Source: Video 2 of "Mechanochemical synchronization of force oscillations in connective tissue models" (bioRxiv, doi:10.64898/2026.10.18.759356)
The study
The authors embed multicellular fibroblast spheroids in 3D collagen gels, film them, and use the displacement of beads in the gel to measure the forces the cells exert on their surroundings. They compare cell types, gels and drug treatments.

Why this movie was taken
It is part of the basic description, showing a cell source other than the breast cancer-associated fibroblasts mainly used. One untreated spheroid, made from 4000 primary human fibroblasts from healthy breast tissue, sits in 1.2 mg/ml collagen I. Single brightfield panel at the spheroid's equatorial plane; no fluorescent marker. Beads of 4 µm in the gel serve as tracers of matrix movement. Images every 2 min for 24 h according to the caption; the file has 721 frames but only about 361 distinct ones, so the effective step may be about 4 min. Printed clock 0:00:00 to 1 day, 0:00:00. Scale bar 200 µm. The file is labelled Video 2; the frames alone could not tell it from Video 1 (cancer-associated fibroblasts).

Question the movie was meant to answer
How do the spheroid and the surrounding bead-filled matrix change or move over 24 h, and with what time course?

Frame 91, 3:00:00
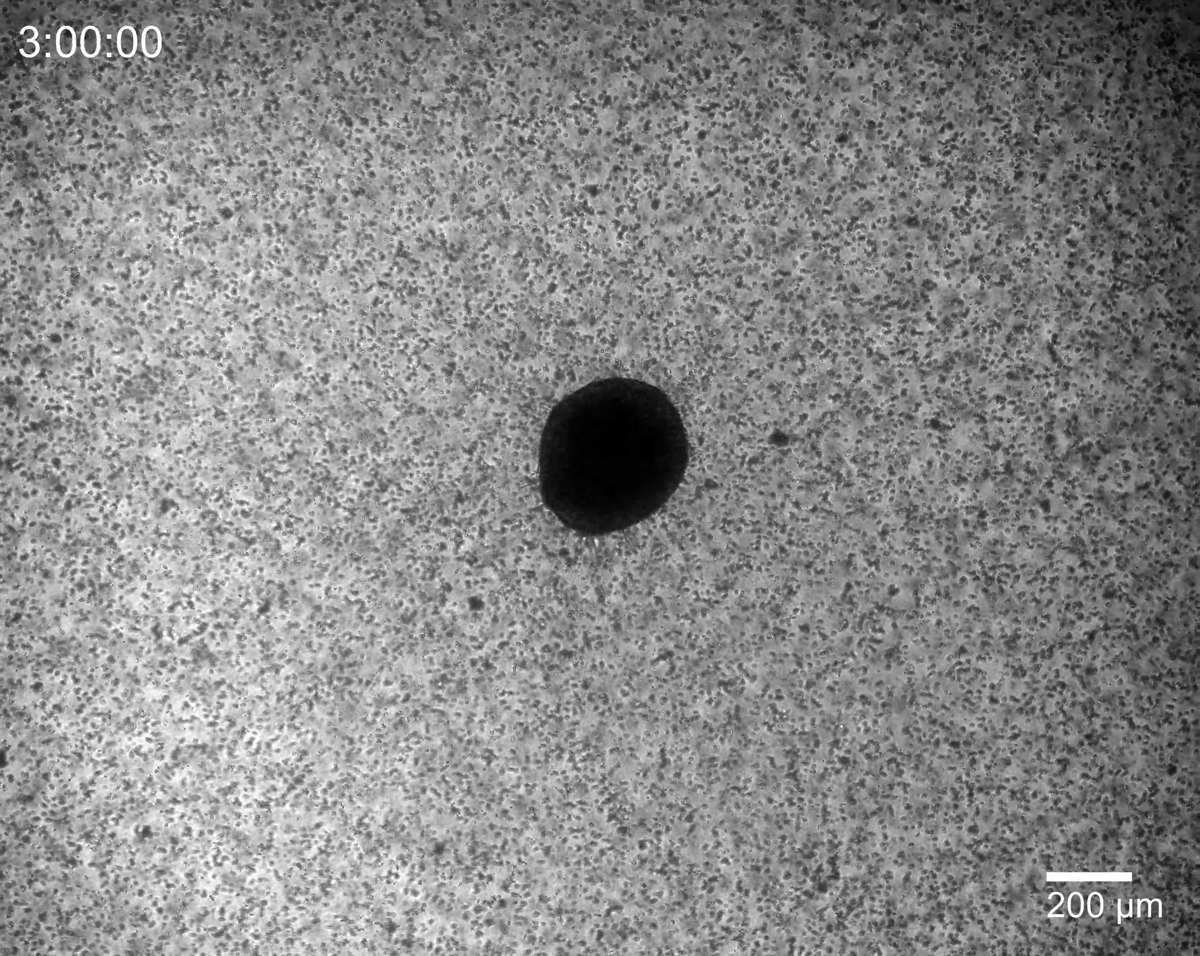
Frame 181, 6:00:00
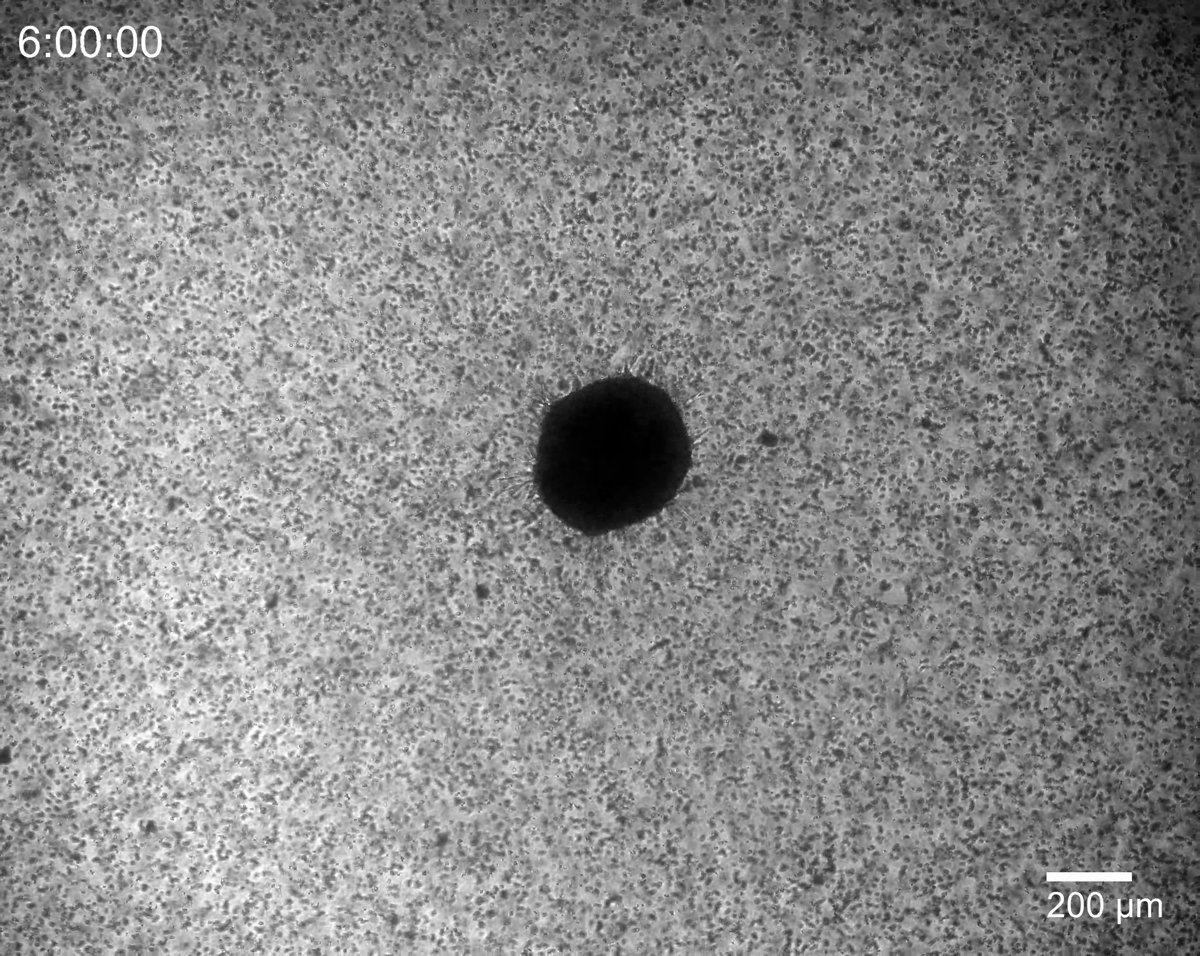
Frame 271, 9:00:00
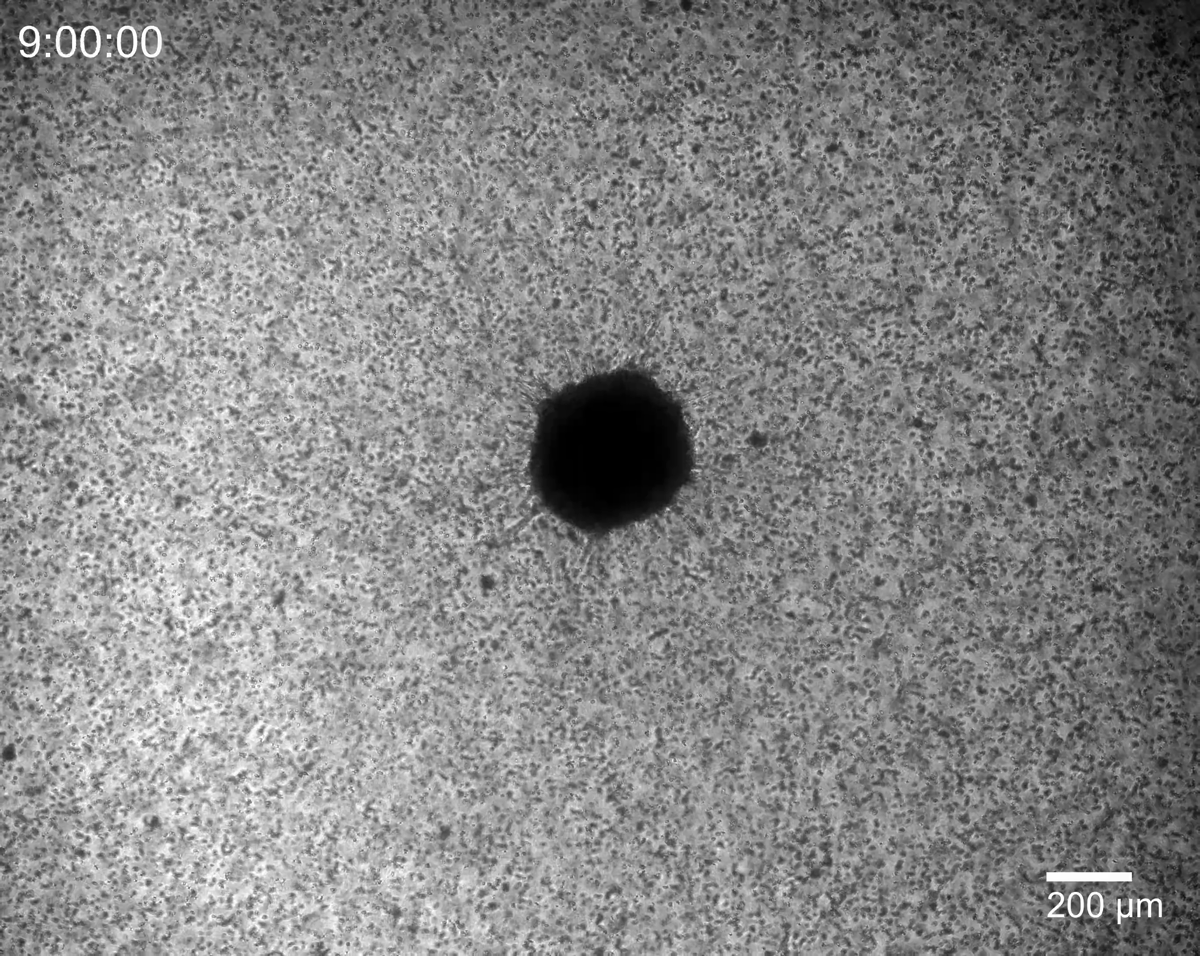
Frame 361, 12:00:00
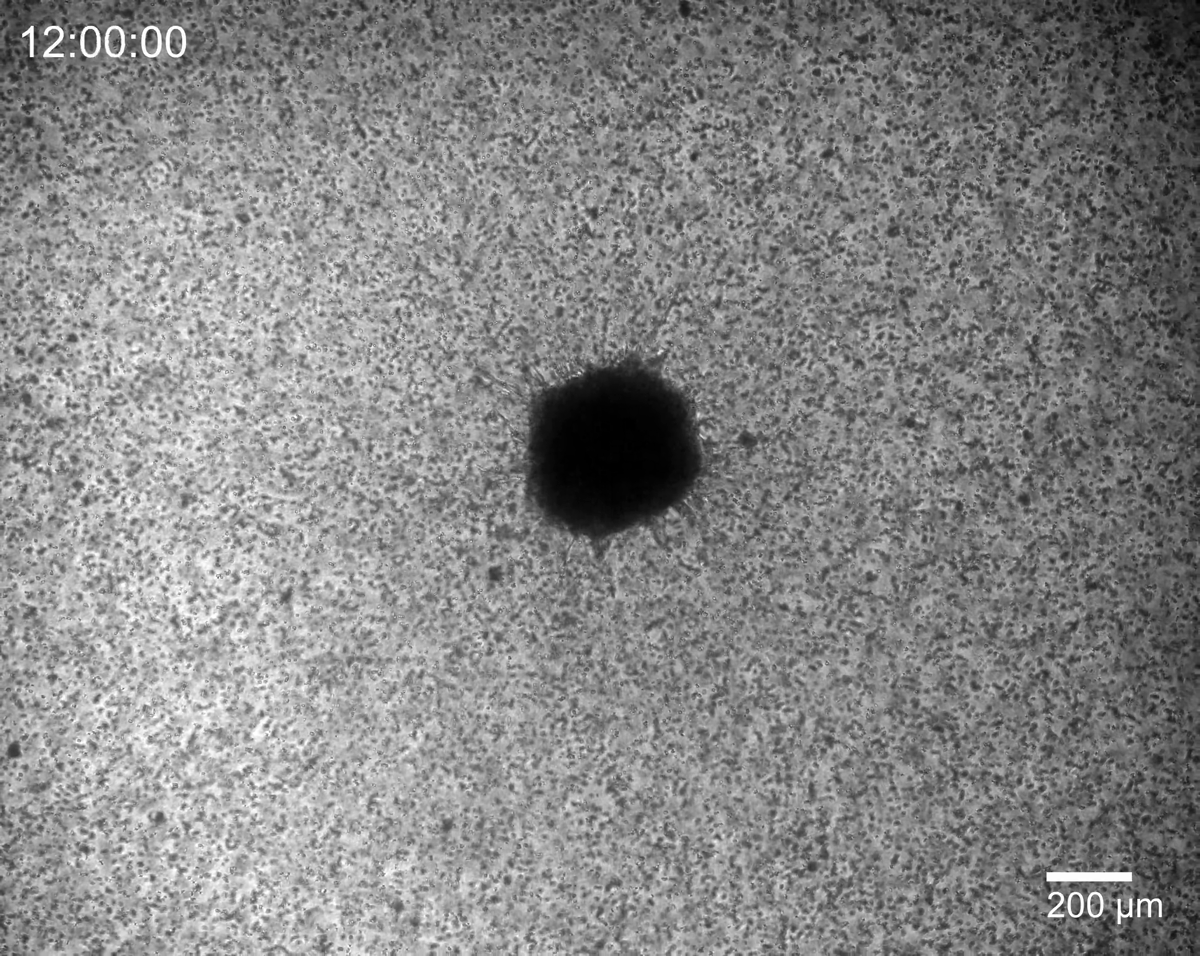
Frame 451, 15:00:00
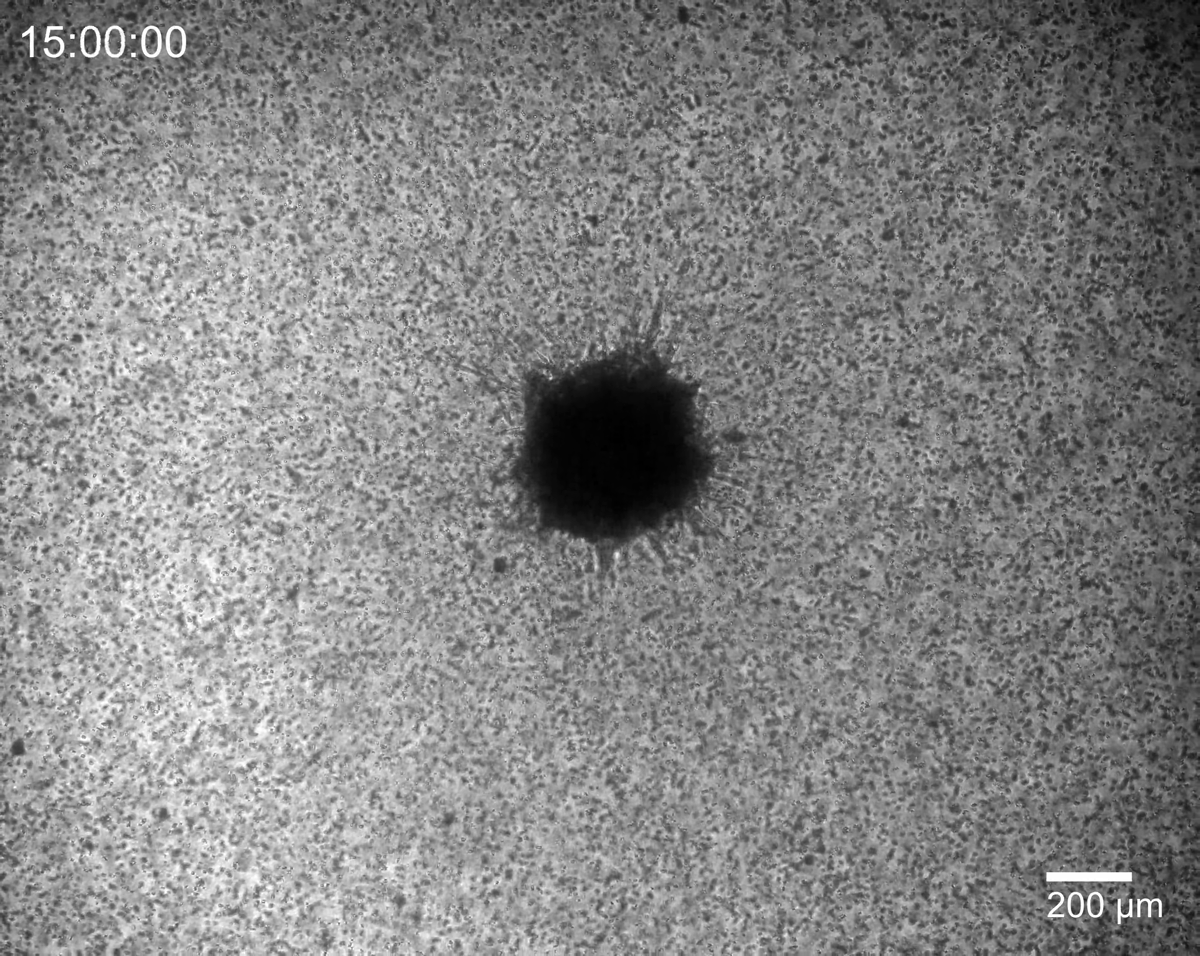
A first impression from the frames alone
One large, spheroid-wide release and re-tightening, nearly equal in size near and far. Seen (tracked in note 4): between 9:24 and 9:32 the matrix springs outward by about 3.5 µm on every side, almost as much at 1 mm as beside the spheroid, and by 9:44 it has been pulled in past its earlier position. Established: collagen under live cell tension recoils when myosin tension falls. Inference: thousands of cells, or the rim cells that carry the load, dropped and regained tension within two or three images, which needs a coordinating signal (calcium, mechanical coupling, or a shared medium stimulus). The cumulative displacement falls with distance but the recoil hardly does. The recoverable elastic part may therefore be long-ranged, while the extra displacement near the spheroid is locked-in remodelling. Only one event of this size occurs, so an outside jolt, temperature change or medium disturbance remains a serious alternative.

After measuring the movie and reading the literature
A rare full-size force pulse in healthy fibroblasts
The sudden outward spring of the gel at 9.5 hours looks like one ordinary-sized pulse of the collective force oscillations that the paper is about; by the same measure this one healthy-fibroblast spheroid makes it once in 24 hours, and one cancer-associated fibroblast spheroid makes it 47 times.

What could not be tested comes first: no neighbouring well, cell-free gel or second healthy-fibroblast movie is available, and nothing in this movie reports calcium or myosin. The cause of the event is therefore inferred.

A spheroid of healthy breast fibroblasts pulls steadily on its collagen for most of the day. At 9:24 it lets go. Over two image steps the gel moves outward in all eight sectors, by 3.6 µm beside the spheroid and 3.05 µm in the outermost ring, more than a millimetre away. The rim moves out by 4 µm at the same time and returns only partly. Within about ten minutes the gel is pulled back beyond its earlier position, though still short of its previous trend. The first reader's observation is correct.

It is not an optical artefact: sharpness, brightness and stage position do not step, and a magnification field fits worse than a nearly flat, slowly falling one. A jolt to the dish remains possible but unlikely, because one cancer-associated fibroblast spheroid shows 47 such releases of 1.3-4.0 µm and one liver stellate cell spheroid 11 of 2.2-8.7 µm. With an ERK inhibitor, outward steps fall from 81 to 9, not to none. The healthy spheroid has only 2 by the same measure. The size and shape are usual; the rarity is not.

This is the paper's own subject. The caption names this movie as an example of force oscillations, Figure 1c shows the outward relaxation, and Extended Data Figure 18 shows pulses at all angles together. The nearest earlier paper opened, from 2020, describes collective pulsing with slow contraction and fast relaxation, and slowly decaying displacement in stiffened collagen. Long intervals are also plotted for some cancer-associated fibroblast measurements. 'Similar force oscillations' is generous for this movie, which has one full pulse in 24 hours.

The first reader's second idea has mixed support. In the cancer-associated fibroblast spheroid, pulses reached further than slow contraction in only 26 of 46 cases, no clear difference. In the stellate cell spheroid they did in 11 of 11, including against contraction mostly of similar size, and here in 1 of 1. Elastic release over slower remodelling could explain this, but so could the response of a stretched gel to fast loading. With one spheroid per cell type it is a lead only. The published force analysis averages over distance, and I did not find the comparison in what I read. To test it, fit displacement against distance separately for release, recovery and quiet contraction in many spheroids, then dissolve actin to separate elastic from permanent displacement.

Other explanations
1) Outside jolt, temperature or medium disturbance (about 7%): not testable without neighbouring wells, and the event is single. Against it: common shift during the recoil is only (-0.05, -0.32) µm, the gel re-tightens past its earlier position, and size and shape match pulses in two other recordings. A jolt that triggered a real pulse cannot be excluded. 2) Focus or magnification change (under 2%): a pure magnification field explains 82% of displacement variance against 98% for a nearly flat, slowly falling field; no sharpness step; an imaging disturbance at 249-251 gave only ordinary creep. The fitted centre lies between spheroid and image centre, only about 28 px apart, and does not decide. 3) Tear or detachment in the gel (about 1%): it would be local and lasting, whereas this is isotropic and reverses. 4) For the flatness: measurement bias at small displacement is rejected, because creep windows of similar or larger amplitude remain steeper here and in HSC. Fast loading, or the response of a prestretched nonlinear gel, rather than remodelling, remains open.

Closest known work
Nearest opened: PMC7192581 (eLife 2020; passages around search words): collective pulsing of luminal B breast spheroids in collagen, about 15 min contraction, 5 min relaxation with outward fields, 2-20 µN; also displacement fields that flatten to a slope of about -0.2 as the gel stiffens. Same: method, pulse form, slow decay with distance. Differs: other cell source, frequent pulsing. Left as new after it and the source preprint (opened; PMC13738475): only the rarity in one healthy spheroid and the range comparison of pulse against slow contraction. PMC3653915 (abstract only): myofibroblast contraction cycles tied to calcium oscillations. PMC6478854 (abstract only): fibroblast contractions send far-reaching deformation through collagen.

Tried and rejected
Magnification or focus artefact, stage shift, exposure step: rejected. Small-displacement bias as cause of the flat recoil: rejected by amplitude matching. General rule that pulses are flatter than contraction in every fibroblast type: not supported, 26 of 46 in CAFs. Brief pre-release tightening: not seen. Locating the source by fitting the centre: not decisive. ERK inhibition as a pulse-free control: only partial, 9 outward steps remain. Near-ring data after about 18 h were not used for the healthy spheroid, because invading cells enter that ring. Not possible: neighbouring wells, cell-free gel, calcium or myosin imaging.

